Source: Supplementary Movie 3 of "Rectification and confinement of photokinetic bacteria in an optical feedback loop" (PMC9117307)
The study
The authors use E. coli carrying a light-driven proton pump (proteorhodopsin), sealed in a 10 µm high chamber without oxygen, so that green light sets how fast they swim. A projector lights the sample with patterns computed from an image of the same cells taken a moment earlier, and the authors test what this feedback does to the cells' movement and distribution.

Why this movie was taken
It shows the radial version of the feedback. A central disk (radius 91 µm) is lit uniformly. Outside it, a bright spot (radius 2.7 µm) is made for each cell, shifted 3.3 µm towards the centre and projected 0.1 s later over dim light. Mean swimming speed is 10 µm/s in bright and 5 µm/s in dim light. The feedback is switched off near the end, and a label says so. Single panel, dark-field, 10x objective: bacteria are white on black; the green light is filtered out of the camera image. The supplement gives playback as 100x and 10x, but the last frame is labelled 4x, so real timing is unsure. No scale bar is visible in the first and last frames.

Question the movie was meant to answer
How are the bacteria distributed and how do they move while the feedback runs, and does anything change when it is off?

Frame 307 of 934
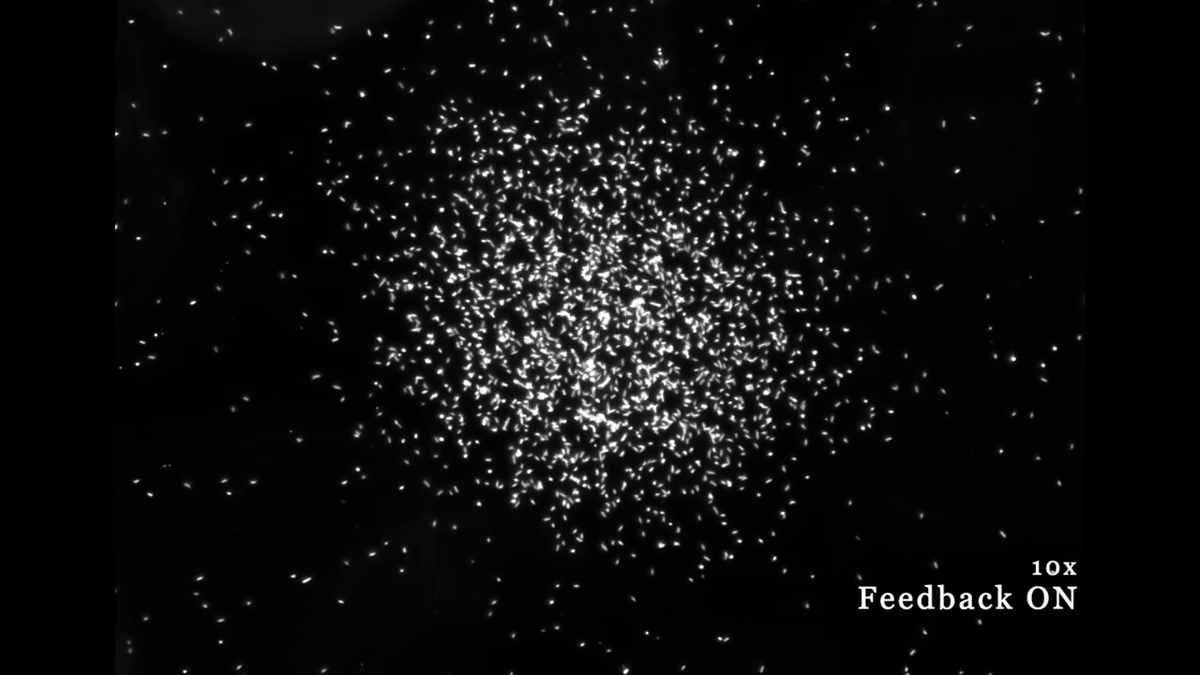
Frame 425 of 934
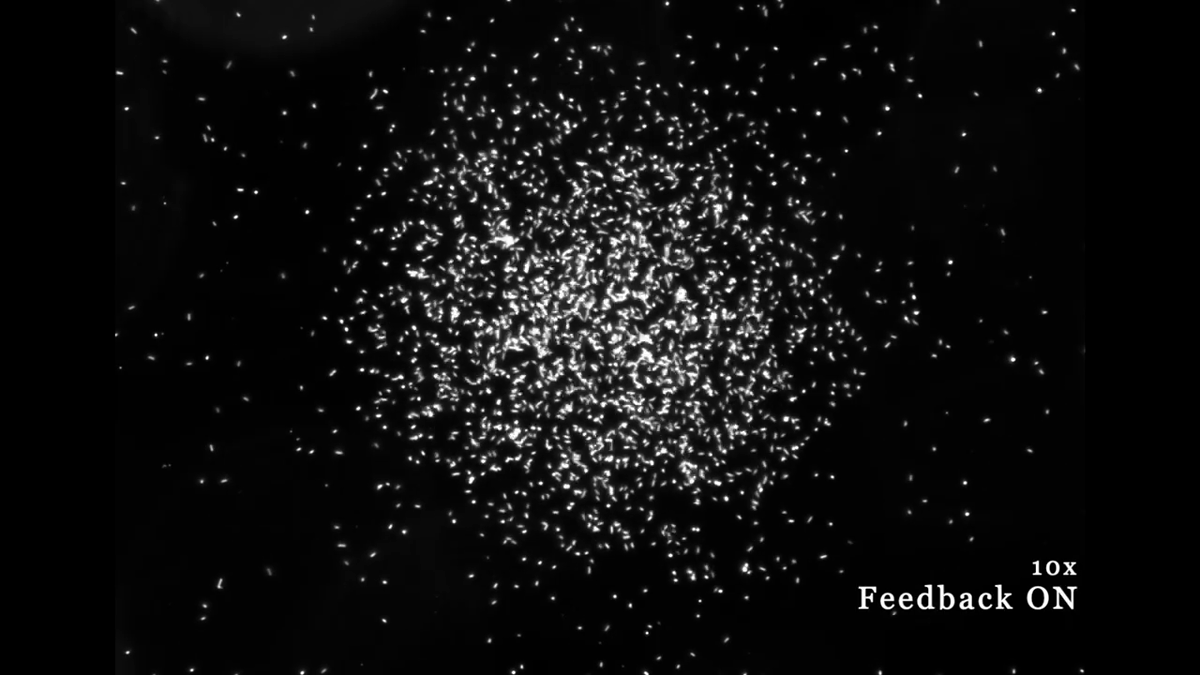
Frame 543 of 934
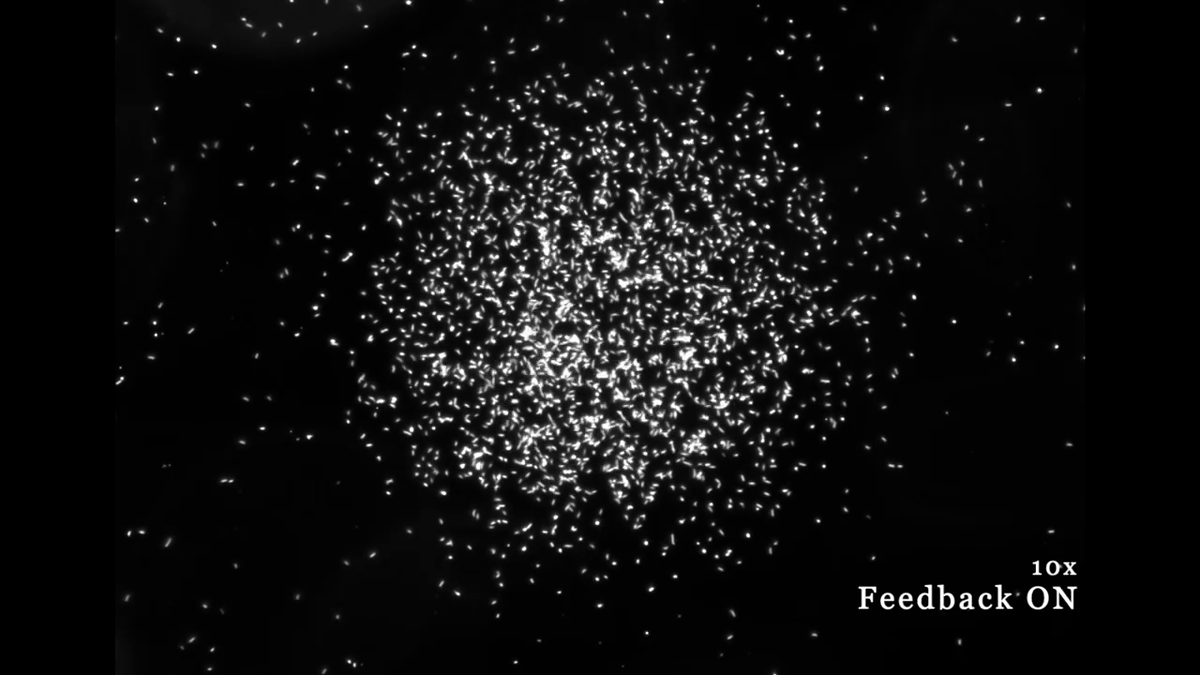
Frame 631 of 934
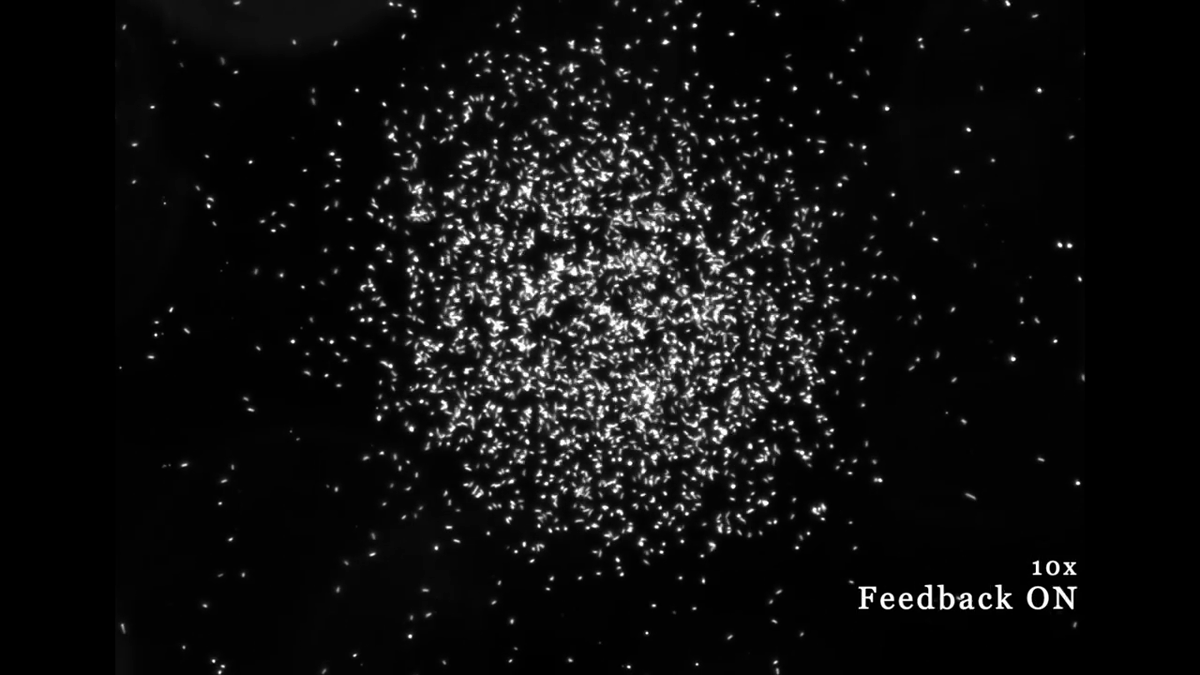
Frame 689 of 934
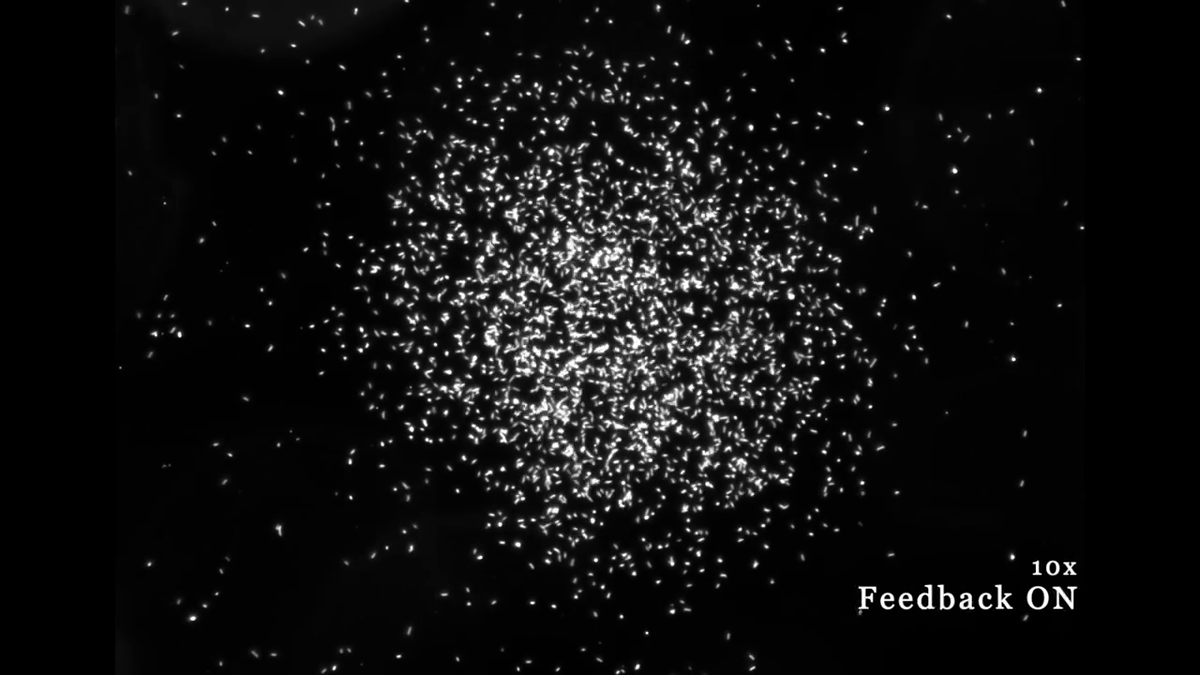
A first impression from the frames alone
Core density saturates while extra cells go to the fringe. Seen: from about frame 250 the core hardly gets denser while cells keep being added, mostly at the fringe (nearly a tenth denser there over 425-543, with no core change). Established: with fixed drift and fixed random spreading, added cells should raise density in proportion everywhere. Inference: transport probably weakens with crowding. Where neighbours are a few micrometres apart, one cell's bright spot covers another and also speeds up outward swimmers. The control loop would then limit its own packing density. Obstruction between cells, and loss of signal where cells overlap, are alternatives.

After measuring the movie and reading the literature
Added bacteria widen a light trap's edge
In one movie, as more swimming bacteria entered a light-feedback trap the centre hardly got denser while the edge spread outwards, which fits, but does not prove, the idea that each cell's spotlight begins to light its neighbours and so weakens the trap.

If cells in this trap ignore each other, adding cells should raise density everywhere by the same factor. The first reader saw that it does not, and in the one movie that can test it (1 of 1) this holds.

Crowded cells merge in the image, so I calibrated detection by adding sparse frames together. After correction, from frames 251-299 to 721-777 the number of cells within 200 um rose 23%, the core 2% (5% by intensity), the rim 29% and the fringe 60%. Isolated cells kept their brightness. Total intensity fell by 6-10% as the cloud dispersed, so intensity is not perfectly conserved, but there is no sign of hidden core cells.

The cause is not shown. I could not follow single cells during feedback, the projected spots are not in this movie, and spot size was not varied independently. 

What can be seen is that the edge is shallower where cells are dense: the local decay length goes from about 25 um in the thin tail to about 100 um at ten times the density. Density alone explains 92% of this; radius and time together do as well. At matched density the slope changed by at most about 6% over the run, which speaks against ageing. 

Overlap of spotlights would give this trend. Put into the authors' formula it fits with a spot area of 31 um2, but the interval (28-34) excludes the geometric 23. Movie 2, with smaller spots, gives 21, with limits (10-33) too wide to show a difference. For the observed added cells, overlap predicts core x1.11-1.16, rim x1.18-1.25 and fringe x1.41-1.52; without overlap every zone gives x1.23; the data show x1.02, x1.34 and x1.73. Overlap therefore moves every outer and inner zone the right way but accounts for only a third to a half of the missing core growth, and particle simulations did not saturate. Merging of dense regions in the thresholded image, or a lit disk unlike the stated 91 um (the shoulder lies at 65-85 um, without a rim peak), could supply the rest; both are guesses.

The paper foresees the mechanism: small spots to avoid overlap, and lower efficiency when spacing nears spot size; the review file says the same of high density. Figs 4 and 5 do not plot Movie 3's profile. Beam overlap between neighbours is also corrected for in colloid work. What is left as new is the measurement, in one run. The decisive test is to vary spot size and cell number while recording the projected pattern.

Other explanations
Disk or illumination differing from that stated (0.15 as main cause, 0.3 as contributor): shoulder at about 65-85 um instead of 91, no rim peak, and early density already falling inside the nominal disk, which neither model explains.
Ageing or loss of light response (0.10): radius plus time fits k as well as density; against it, k at matched density drifts at most about 6%.
Detection overlap or clipping (0.05): raw counts do flatten, but calibrated counts and near-linear intensity agree; intensity is not perfectly conserved on dispersal.
Cells blocking one another (0.05): not measured; the authors say collisions rarely reorient cells in a 10 um chamber.
Cells still arriving (0.05): authors estimate relaxation at about 3 min; the run is about 40 min only if the supplement's 100x is right, and the on-screen 4x/10x labels conflict.
Fixed drift and spreading (<0.03): predicts x1.23 in every zone.

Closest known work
Nearest: PMC9117307 (source, opened) predicts loss of efficiency by overlap. Left as new: the measured flat core with growing edge in Movie 3, and k against density; the mechanism itself is not new.
PMC6089911 (opened, passages): light-activated colloids under feedback; corrects laser intensity for overlapping beams of close neighbours; no trap or saturation in the passages read.
PMC6092124 (opened, passages): same group, light-driven E. coli, density-based feedback; no per-cell spots.
PMC6154969 (opened, passages): feedback-steered microswimmers gathered at a target; repulsion and noise limit packing, no shared illumination.
PMC12632167: abstract opening only; active colloids with sensory delay.

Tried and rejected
Tracking inward versus outward speed in the ON phase: cells move too far between kept frames to link.
First background image contained the core and over-subtracted it (16 grey levels instead of 4); replaced.
First scale guess (0.59 um/px) dropped after finding side bars.
First particle simulation used 2.7 um reach, too small to catch a slow cell at shift 3.3 um, and a wide speed spread; rerun at 2.9-3.5 um. Neither saturated.
'Simple overlap is the whole cause', given 0.4 in my first draft, is contradicted by checks and is now 0.1.
Neighbour light in Movie 1 not measured: sparse cells, merged spots, trails over cells. Movie 4 not quantified.

